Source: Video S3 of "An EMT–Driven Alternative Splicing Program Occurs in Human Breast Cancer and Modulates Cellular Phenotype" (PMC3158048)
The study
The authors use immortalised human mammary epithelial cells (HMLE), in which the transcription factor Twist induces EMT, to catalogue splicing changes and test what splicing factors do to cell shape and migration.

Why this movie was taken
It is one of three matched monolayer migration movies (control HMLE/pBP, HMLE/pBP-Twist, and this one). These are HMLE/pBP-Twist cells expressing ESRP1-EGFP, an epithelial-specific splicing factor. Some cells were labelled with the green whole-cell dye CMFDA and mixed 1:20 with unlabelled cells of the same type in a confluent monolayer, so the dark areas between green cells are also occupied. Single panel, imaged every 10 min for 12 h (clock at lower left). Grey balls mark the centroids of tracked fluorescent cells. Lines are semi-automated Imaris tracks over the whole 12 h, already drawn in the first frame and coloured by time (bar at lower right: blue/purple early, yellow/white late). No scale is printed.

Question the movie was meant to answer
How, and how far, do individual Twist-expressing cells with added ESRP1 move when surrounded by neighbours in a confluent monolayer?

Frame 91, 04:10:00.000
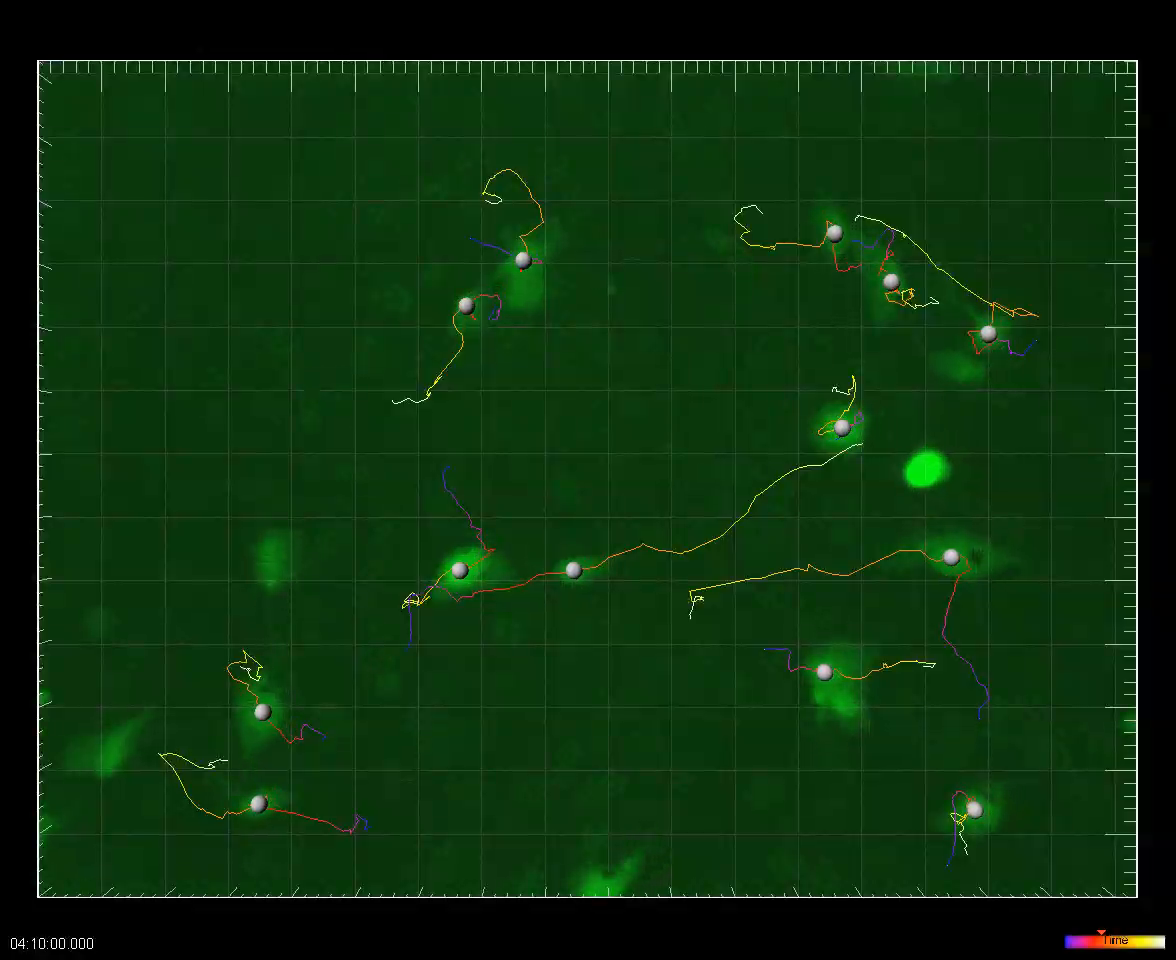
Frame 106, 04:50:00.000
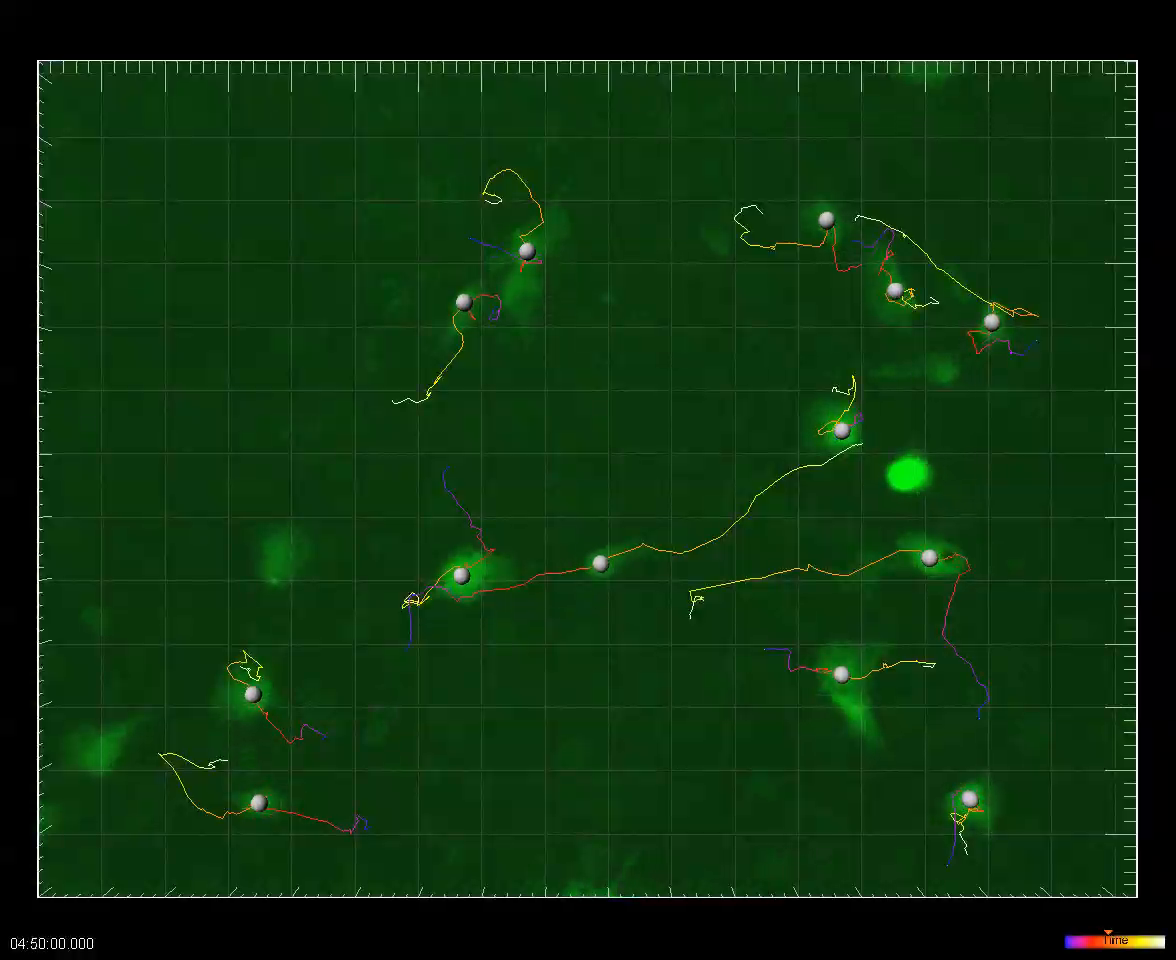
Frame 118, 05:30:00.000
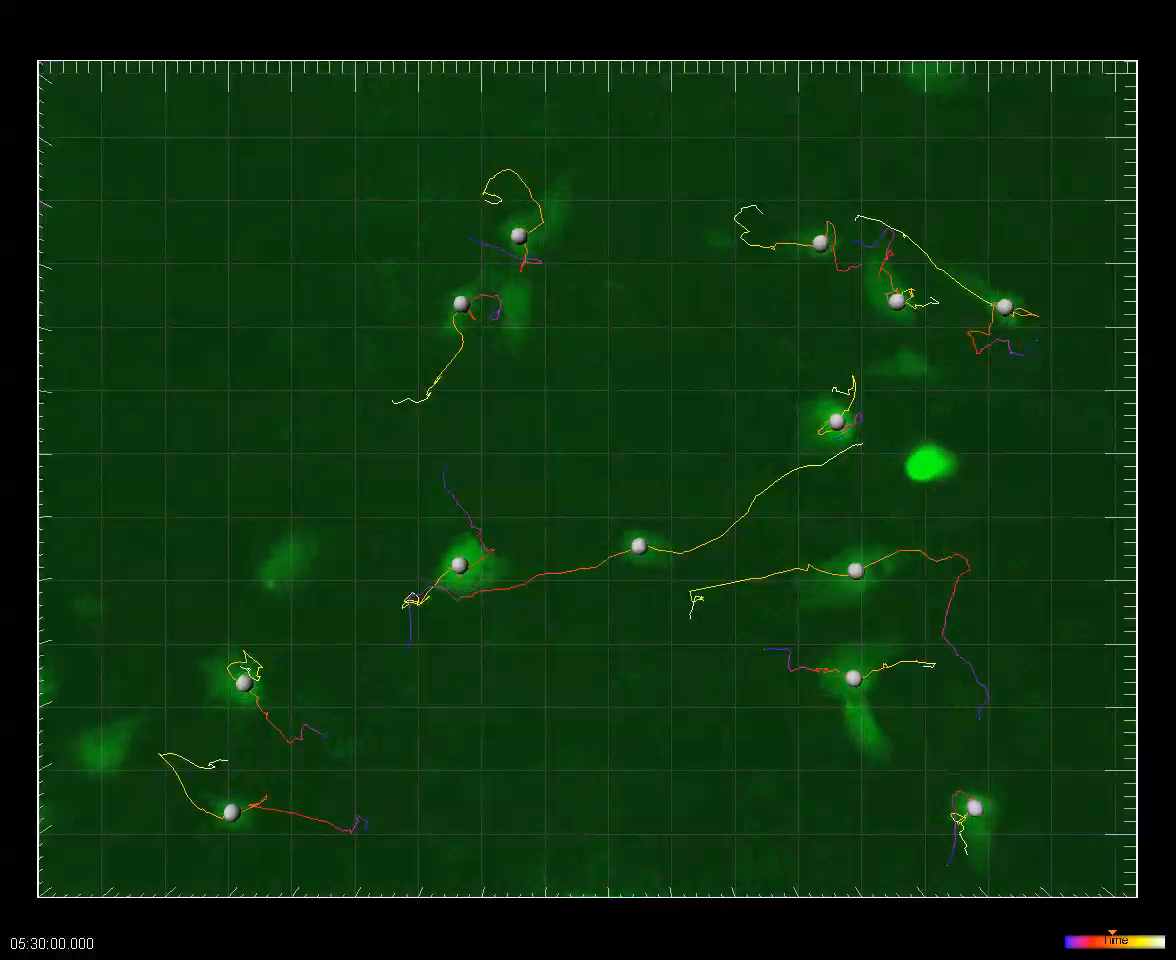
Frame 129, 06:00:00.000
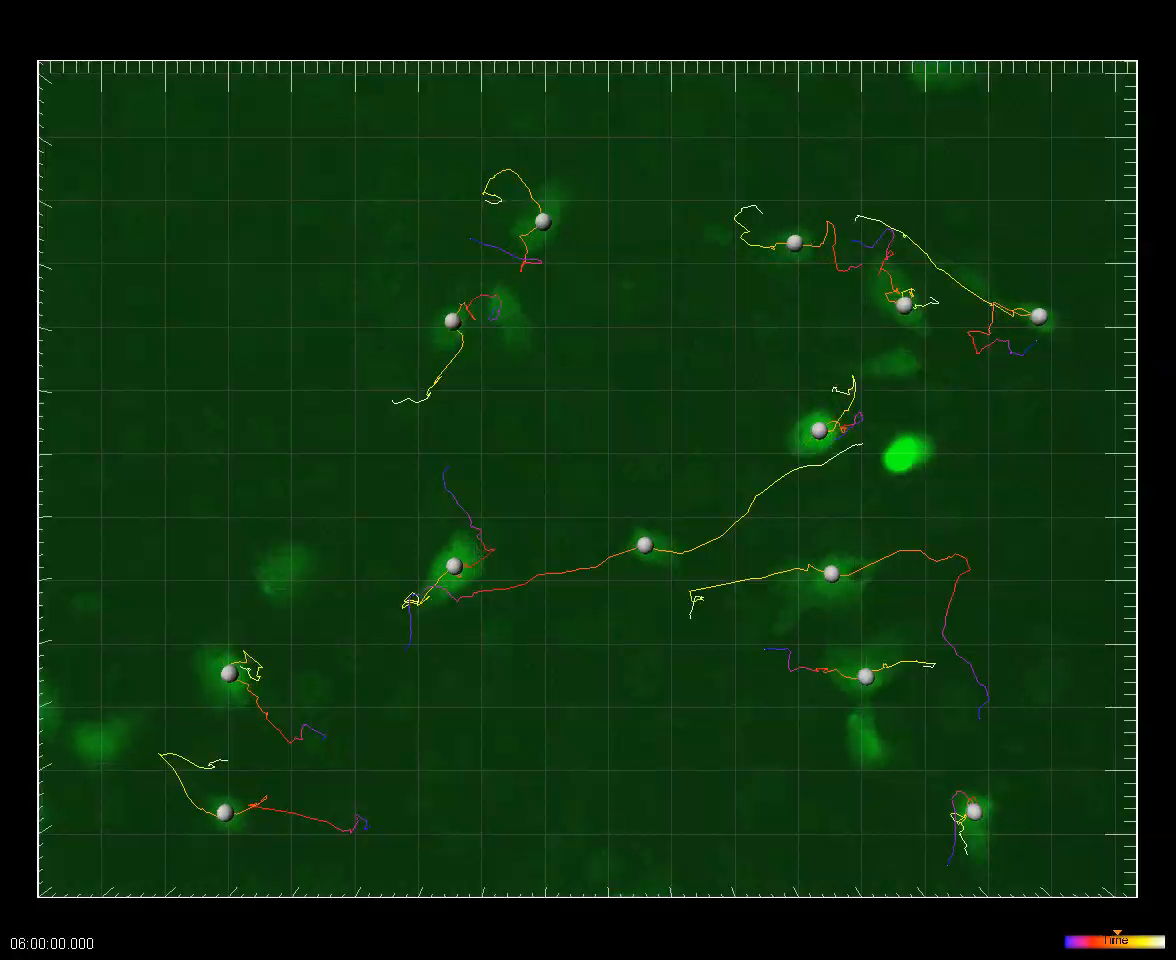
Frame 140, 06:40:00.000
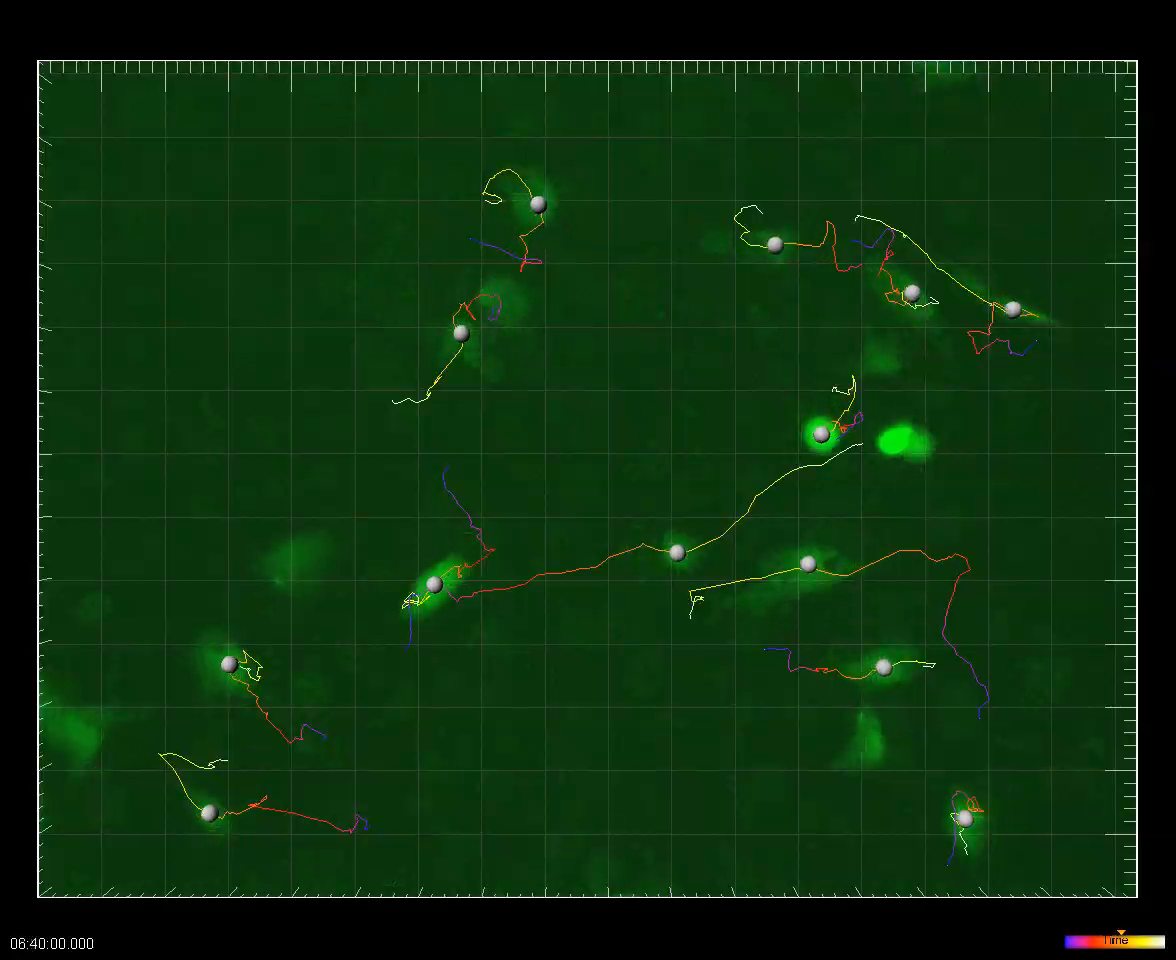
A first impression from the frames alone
Three neighbouring cells travel in near-parallel lanes of alternating direction: cells may share an axis without sharing a heading. Seen: from about 04:40 to 09:00 the small runner heads one way, the cell at right travels back along an adjacent, nearly parallel line, and the tapered cell below creeps in the runner's direction. The cell at right and the tapered cell are mostly elongated along these lines. Established: spindle-shaped cells in dense layers can align like a nematic, sharing an axis while moving both ways along it, sometimes as antiparallel streams. Inference: the near-zero heading correlation in my summary (mean cosine about -0.1) measures polar order only and would miss this. ESRP1 might therefore leave axis coupling in place, or restore it, without restoring polarity coupling. Three lanes could be chance, and the runner later leaves its lane.

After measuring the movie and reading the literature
Opposite-moving neighbours: real tracks, probably chance lanes
Three of 13 tracked cells really did travel along nearly the same line for about four hours, one against the other two, but three cells like this turn up by chance in most randomised versions of the movie, and only a weak, short-range hint of shared direction remains.

The test that would decide this, the long axes of unlabelled cells between the lanes, cannot be run: compression has erased them.

What is seen: three of 13 tracked cells, in one field, moved along nearly one line between frames 85 and 181. The runner went at +22 deg, the cell at right at -172 deg, and the tapered cell at +5 deg. The green bodies travel with their balls, and opposed motion is not drift. Shape fits less well. The right cell lay along its path in 11 of 11 matched frames, but the tapered cell lay across its lane in 6 of 13, while overlapping an untracked labelled cell. After they separated, that neighbour stood at 108 to 65 deg until frame 153.

Are the lanes more than chance? Probably not. With track headings rotated at random, 61% of shuffles of the same window contain an antiparallel neighbour triple as tight; 11% do when both fastest cells must take part. Body axes of the 13 tracked cells show no field-wide order (S 0.24, p 0.49). The method finds order where it is plain: in control cells, which visibly stream together, cos is 0.80 and cos2 0.65 for near pairs.

Some results go the other way. Displacement-weighted doubled-angle correlation of near pairs, pooled over 24 settings, is 0.17 with p 0.035, and its polar counterpart is -0.19. It survives a fair removal of the best triple in three of four settings. The signal is strongest below 90 px (0.44, p 0.04), where cells pass or part, and is not significant at the lanes' own range of 90-350 px (0.09, p 0.14). So cells in contact may share an axis while heading apart, but contact repulsion would do that without nematic order. That cause is untested.

Nothing ties this to ESRP1. Twist cells show the same near-pair value (0.19, p 0.043). Their body-axis order is nominally higher (S 0.49, p 0.038), yet does not differ significantly from ESRP1 (p 0.27).

The paper prints these tracks in Fig 6B and its windrose, but Figs 6, 7, S7, S8, S9 and the passages read measure no neighbour order. The nearest opened result, antiparallel endothelial streams on grooves (PMC9120158), is larger, stable and externally guided. I conclude that the lanes are real tracks, most likely a chance arrangement; a weak local coupling remains open.

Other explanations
1. A weak short-range coupling of travel axis, not specific to ESRP1 (about 25%). For: the global p of 0.035 above, and similar in Twist (0.19, p 0.043). It is strongest below 90 px (cos2 0.44, p 0.04, with cos -0.45), so touching cells passing or moving apart would suffice without nematic order (inference). In Twist the <90 px pairs move together instead (cos +0.55, p 0.02). Against: 13 cells, one field, p near 0.04 without correction for the several measures tried; not significant at 90-350 px.
2. ESRP1 specifically retains or restores axis coupling (about 3%). Against: Twist shows it equally. Body-axis order is nominally higher in Twist (13 cells, S 0.49, p 0.038; 7 of 13 frames p<0.05) than in ESRP1 (S 0.24), but the difference is not significant (permutation p 0.27), so no treatment effect in either direction is shown.
3. A substrate or flow axis along x (about 2%). For: net rms 179 px in x vs 96 in y. Against: 100 vs 78 without the two longest tracks.
4. Drift or tracking error: excluded for the opposed pair.

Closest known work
Nearest opened: PMC9120158 (passages): antiparallel streams 100-150 um wide in confluent HUVEC on microgrooves. Same: adjacent opposite motion on one axis. Differs: grooves impose the axis, many cells, stable streams; flat controls did not show them.
PMC11923915 (passages): neural progenitors with head-tail-blind alignment and back-and-forth motion; same concept, with dense order.
PMC7542457 (passages): orientation packs of 5-10 cells in jammed and partial-EMT airway layers, growing on unjamming; no ESRP1 or Twist.
PMC11459176 (abstract only): model of local nematic order.
Left as new: only the possibility of weak short-range axis correlation in Twist and Twist/ESRP1 layers, unproven. No ESRP1 paper on this was found in one search.

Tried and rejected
Unlabelled neighbours: dim blobs only, axes unreadable. Structure tensor of Fig S8A: figures not in the sandbox. First shape statistics included frame-corner objects; redone, but that linking could count one cell twice (30 'cells', S 0.09, p 0.77; Twist 17, S 0.46, p 0.027), so identities were fixed to tracked cells. My earlier argument that the signal vanishes without the lane pairs was selective and is withdrawn after the fair version; so is the suggestion that ESRP1 loses Twist's body-axis order (p 0.27). Body axes of near neighbours in ESRP1 were weakly positive (0.22 within 150 px, rough error 0.16). A check returned nothing; rerun as a check.

